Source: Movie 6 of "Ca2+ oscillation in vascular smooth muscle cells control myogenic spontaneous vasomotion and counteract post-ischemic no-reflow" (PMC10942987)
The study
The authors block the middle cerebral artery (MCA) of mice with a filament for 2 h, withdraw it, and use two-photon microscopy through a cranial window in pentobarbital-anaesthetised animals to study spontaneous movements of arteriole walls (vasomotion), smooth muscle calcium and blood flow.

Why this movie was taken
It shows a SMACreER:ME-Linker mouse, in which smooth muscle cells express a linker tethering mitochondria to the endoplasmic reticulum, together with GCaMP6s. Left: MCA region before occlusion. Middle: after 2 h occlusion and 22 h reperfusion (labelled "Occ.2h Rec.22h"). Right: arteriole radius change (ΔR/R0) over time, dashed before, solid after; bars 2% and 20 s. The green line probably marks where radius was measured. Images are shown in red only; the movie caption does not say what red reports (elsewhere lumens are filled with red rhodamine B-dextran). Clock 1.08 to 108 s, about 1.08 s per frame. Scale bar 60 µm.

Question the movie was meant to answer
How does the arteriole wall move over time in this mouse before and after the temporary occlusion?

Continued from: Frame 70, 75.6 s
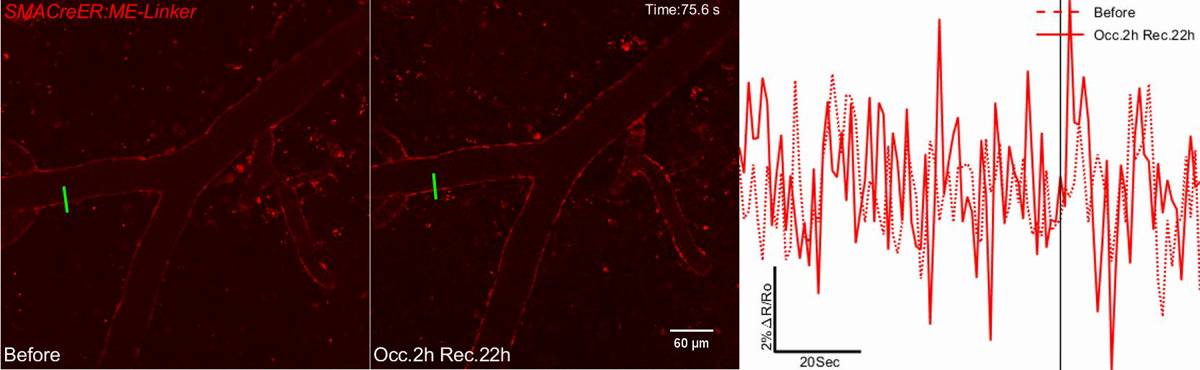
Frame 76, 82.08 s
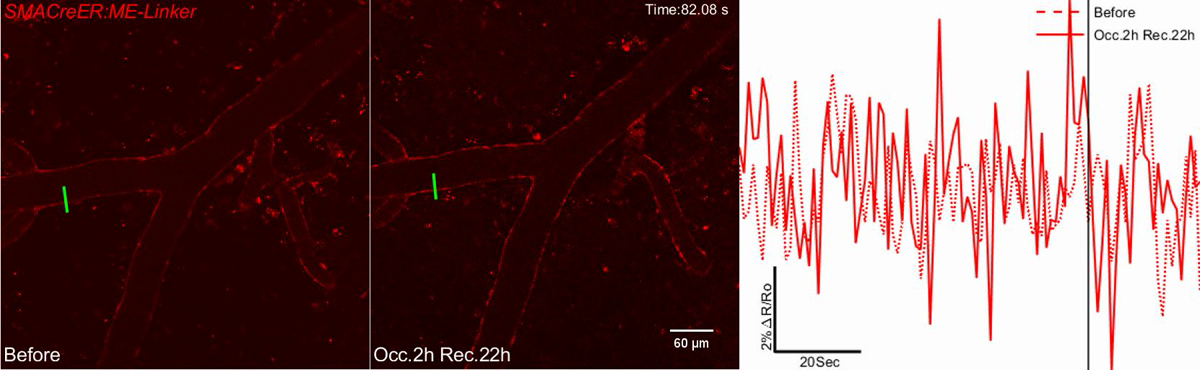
The arteriole's traces widen in both recordings, but little of this is seen as dilation of the measured segment. After reperfusion, the radius leaps nearly 5% or more in one sample to its highest point so far, at 77.8 s, running off the top of the plot, then loses at least 3% in the next. The paired walls beside the line separate by only about 0.5%, so most of this spike is probably an error on the single measured wall. Farther along the branch, toward the bifurcation, the walls do separate by about 2% around this time, so a small local relaxation is possible there. The trace then stays 1 to 2% above its 75.6 s level for about 3 s, but beside the line the spacing is unchanged, so continued muscle relaxation is not confirmed.

Before occlusion, the trace climbs by roughly 2 to 2.5% over about four samples, pausing once, to a peak near 80 s. That pace fits smooth muscle releasing the tone suggested since about 67 s, probably as cytosolic calcium is cleared, and the walls do move apart slightly, by under 1%. The return to the 75.6 s level takes only about 2 s, so pulsation or detection error may sharpen it. The labelled walls show no ballooning.

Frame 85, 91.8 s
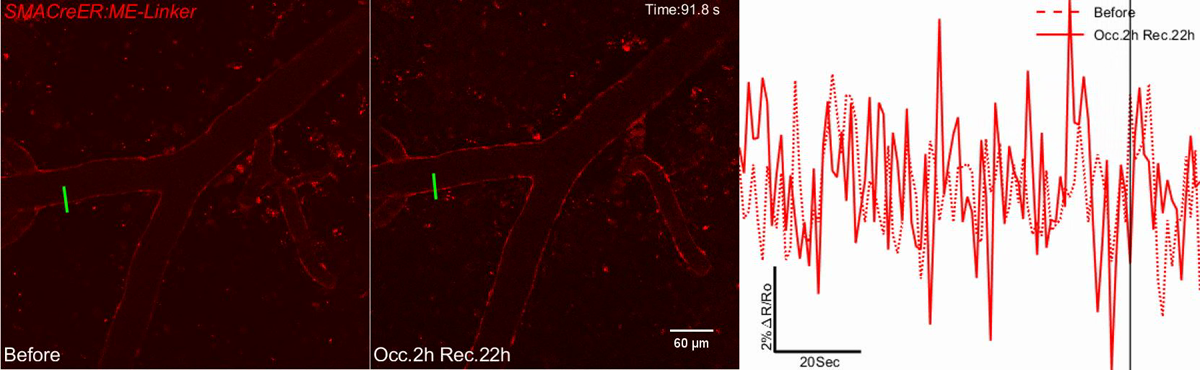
The reperfused arteriole constricts for several seconds. Its two labelled walls come together by a little over 1% by 84 s and about 2% by 87.5 s, then partly recover by 89.6 s and are about 1% closer than at 82 s when the interval ends. Moving together over some 5 s fits smooth muscle shortening, probably as calcium re-engages actomyosin. The trace exaggerates this: its radius falls about 5.5% over three samples, from near 81 s to 84 s, rebounds about 3.5% in two samples, then drops nearly 5% or more in one, to its lowest reading yet at 87.5 s, at the plot's lower edge. It regains as much by 89.6 s and loses over 2% by 91.8 s. The rebound at 86.4 s is absent from the walls, so wall-detection error and perhaps undersampled pulsation probably add the fast part. One constriction does not make a rhythm.

Before occlusion, the trace widens about 1.5% by 84 s, narrows by roughly 2.5% to near 87 s, then re-widens unevenly by nearly 4%. The spacing of the walls does not follow this course, and the last jump is too abrupt for relaxation alone. Neither recording shows local spasm.

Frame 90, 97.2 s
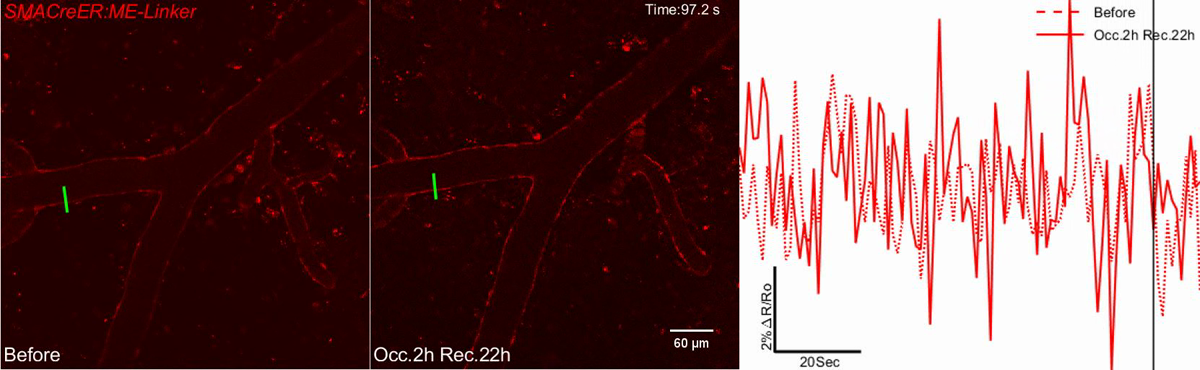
The reperfused arteriole recovers from its constriction and then narrows again. Its paired walls separate by about 1.5% between 92 and 96 s, a pace that smooth muscle relaxation could produce, probably as cytosolic calcium is cleared, and come together by a similar amount at 97.2 s. This supports my suggestion that tone had been slightly raised until 91.8 s. The trace moves farther: its radius rises about 4% in two samples, to 94 s, too fast for relaxation alone and not matched by the walls, then falls by a little over 3% in three samples, pausing once, ending just under 1% above its 91.8 s level. The excess is probably wall-detection error or undersampled pulsation.

Before occlusion, the trace loses about 1.5%, then regains roughly as much by 96 s. Reaching a similar high level twice could mean a few seconds of low tone, but the two walls do not separate. It then falls by about 2% in one sample, which cannot yet be called constriction. The labelled walls show no local spasm in either recording.

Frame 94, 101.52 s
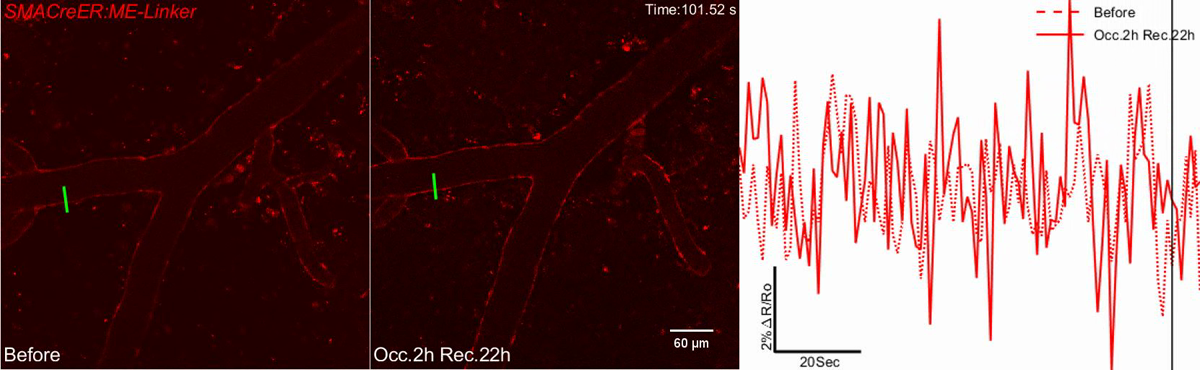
The arteriole's trace falls sharply before occlusion, while after reperfusion it settles into one of its calmer stretches. Before occlusion, the drop at 97.2 s continues for two more samples, to the lowest pre-occlusion reading so far near 99.4 s, about 5 to 5.5% below the 96 s peak. Three falling steps would suit smooth muscle shortening, probably as calcium re-engages actomyosin, but the two labelled walls sit less than 1% closer than average meanwhile. A slight constriction, magnified by error on the one measured wall, is therefore more likely than a 5% one. The trace regains over 2% in one sample before narrowing again.

After reperfusion, the radius alternates by about 1.5%, 1%, 0.8% and 0.5%, ending under 1% above its 97.2 s level. The walls vary by about 1% and return close to average, so tone probably changes little. Here the healthy state makes the larger swing in the trace, so big excursions are not unique to the post-stroke recording. The labelled walls show no local spasm in either recording.

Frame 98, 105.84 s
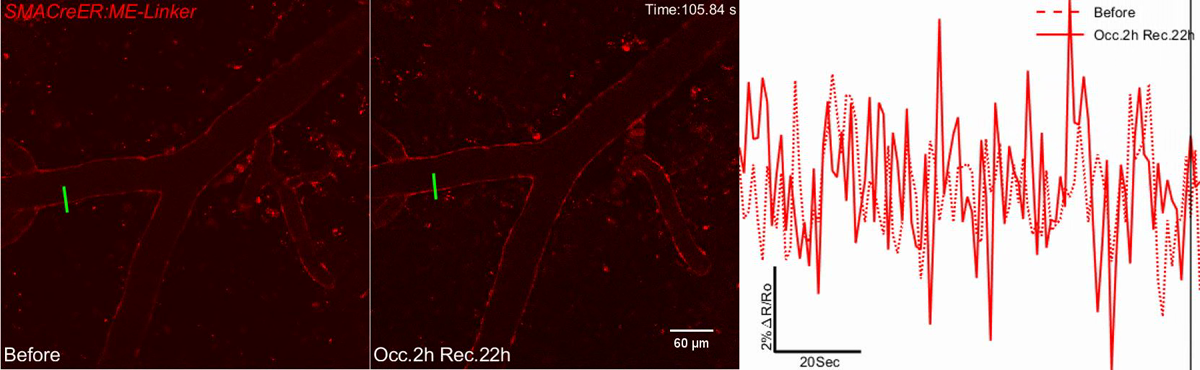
The arteriole's trace rises in both recordings, but the wall spacing gives little sign of dilation. Before occlusion, the radius recovers from its low readings near 99 to 101 s, climbing by roughly 2.5% over three samples, pausing once, to 104.8 s, then gives back about 1.4%. The pace would suit smooth muscle releasing tone as cytosolic calcium is cleared. The two labelled walls keep almost the same separation, however, so any whole-vessel relaxation is small, and this uneven swing does not establish a rhythm.

After reperfusion, the calmer stretch ends. The radius slips slightly, falls about 1.7% in one sample to 103.7 s, then rises more than 3% in two, to about 1.5% above its 101.5 s level. The walls stay within about 0.5% of their average spacing, so this quick dip and rebound probably reflects wall-detection error or undersampled pulsation more than muscle. The label shows no local spasm.

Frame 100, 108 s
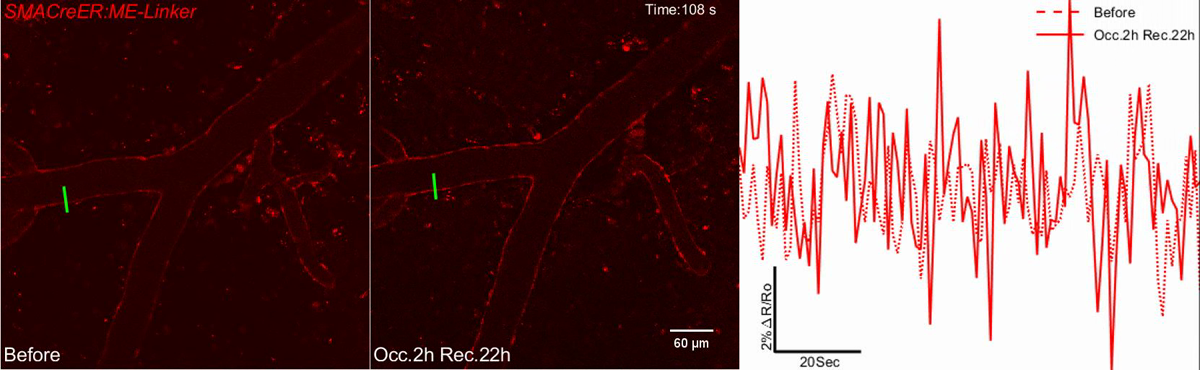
The arteriole ends the recording with traces still moving in both states, without settling into a clear rhythm. Before occlusion, the dip at 105.8 s reverses, with the radius regaining about 1.5%, then falls more than 3% in the final sample, to just above its 99.4 s low. The two walls do not come together at that sample, so it is probably not a constriction. After reperfusion, the radius loses about 1.2% in one sample, then stays nearly level, ending within 1% of its starting value.

Over the whole movie, the post-stroke arteriole shows no progressive narrowing or local spasm. Its paired walls still move together and apart by up to about 3%, most clearly in the narrowing after 6 s, the slow widening from about 26 to 38 s, the wide points near 47 and 51 s and the narrowing near 84 to 88 s. Smooth muscle tightening and relaxing probably drives the slower of these. The drawn excursions are larger, partly because the trace follows one short piece of one wall. This one linker-expressing vessel therefore supports preserved wall mobility, while preserved calcium rhythm or a protective effect of the linker would need calcium signals and control mice.

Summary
Smooth muscle cells ring this MCA-territory arteriole and set its radius. In vasomotion generally, rising calcium tightens their actomyosin, and clearance into the ER, or out of the cell, lets it relax. Here a linker ties mitochondria to the ER, and the wall signal is probably its tag, not calcium or flow. The drawn radius follows one short piece of one wall, so swings shared by both labelled walls are the most credible.

Before occlusion, the trace was high around 21–27 s, low with interruptions to about 43 s, nearly still at 52–55 s, and fell by about 5% between 96 and 99 s. The distance between the walls varied by only about 1% and did not follow these swings.

After 2 h occlusion and 22 h reperfusion, both walls drew together by about 3% after 6 s and stayed close until about 26 s, although the trace rebounded at 22 s. They separated by about 3% between 26 and 38 s, were wide near 47 and 51 s, and came together by about 2% near 84–88 s. Trace extremes at 45, 59 and 78 s were mostly or wholly missing from the walls. The radius ended within 1% of its start, without local spasm.

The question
The movie answers this partly. In both states the trace moves irregularly by a few percent, with no progressive narrowing. Its spread is about 1.4 times larger after reperfusion (range about 9% or more, against under 6%). The traces, complete from the 1.08 s frame, show this. After reperfusion the two walls move oppositely and partly track the trace, so real calibre changes persist, including slow ones that fit smooth muscle. Consecutive post-stroke samples of the trace are almost unrelated, so no slow rhythm is established, and the fast steps probably include undersampled pulsation or wall-detection error. In a companion movie of a reporter mouse without the linker, the trace range instead shrinks after stroke, from about 9% to about 3%; in another, smooth muscle calcium in a linker mouse fluctuates over a similar range before and after. These fit a protective linker, but single vessels cannot prove it, and this movie has no calcium readout.

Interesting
1. The labelled wall remains continuous a day after ischaemia, and its brightness is steady during the recording, suggesting that most smooth muscle cells kept the tag and survived locally. Confidence is moderate, since one optical plane could miss gaps. Imaging stacks through the vessel, followed by smooth muscle and cell-death staining, would test this.

2. After reperfusion the walls move more in opposition than before, most strikingly at 47.5 s, when the diameter grows by about 1.5 µm while the surrounding tissue barely shifts. Sideways brain motion is therefore unlikely. Greater pulsatility, a more compliant wall or small focus changes remain possible. I am confident that a second-long swing is not smooth muscle alone, but unsure of the cause. Faster line scans across both walls, with heartbeat and breathing recordings at several sites, would separate these.

3. Bright compact bodies lie outside the walls near the side branch in both sessions. Similar bodies appear in the calcium channel of a companion linker-mouse movie, which favours autofluorescence, perhaps in perivascular macrophages, over labelled mural cells of vessels crossing the plane. Confidence is low. Imaging a tag-free littermate, then staining for CD206 and smooth muscle actin, would identify them.

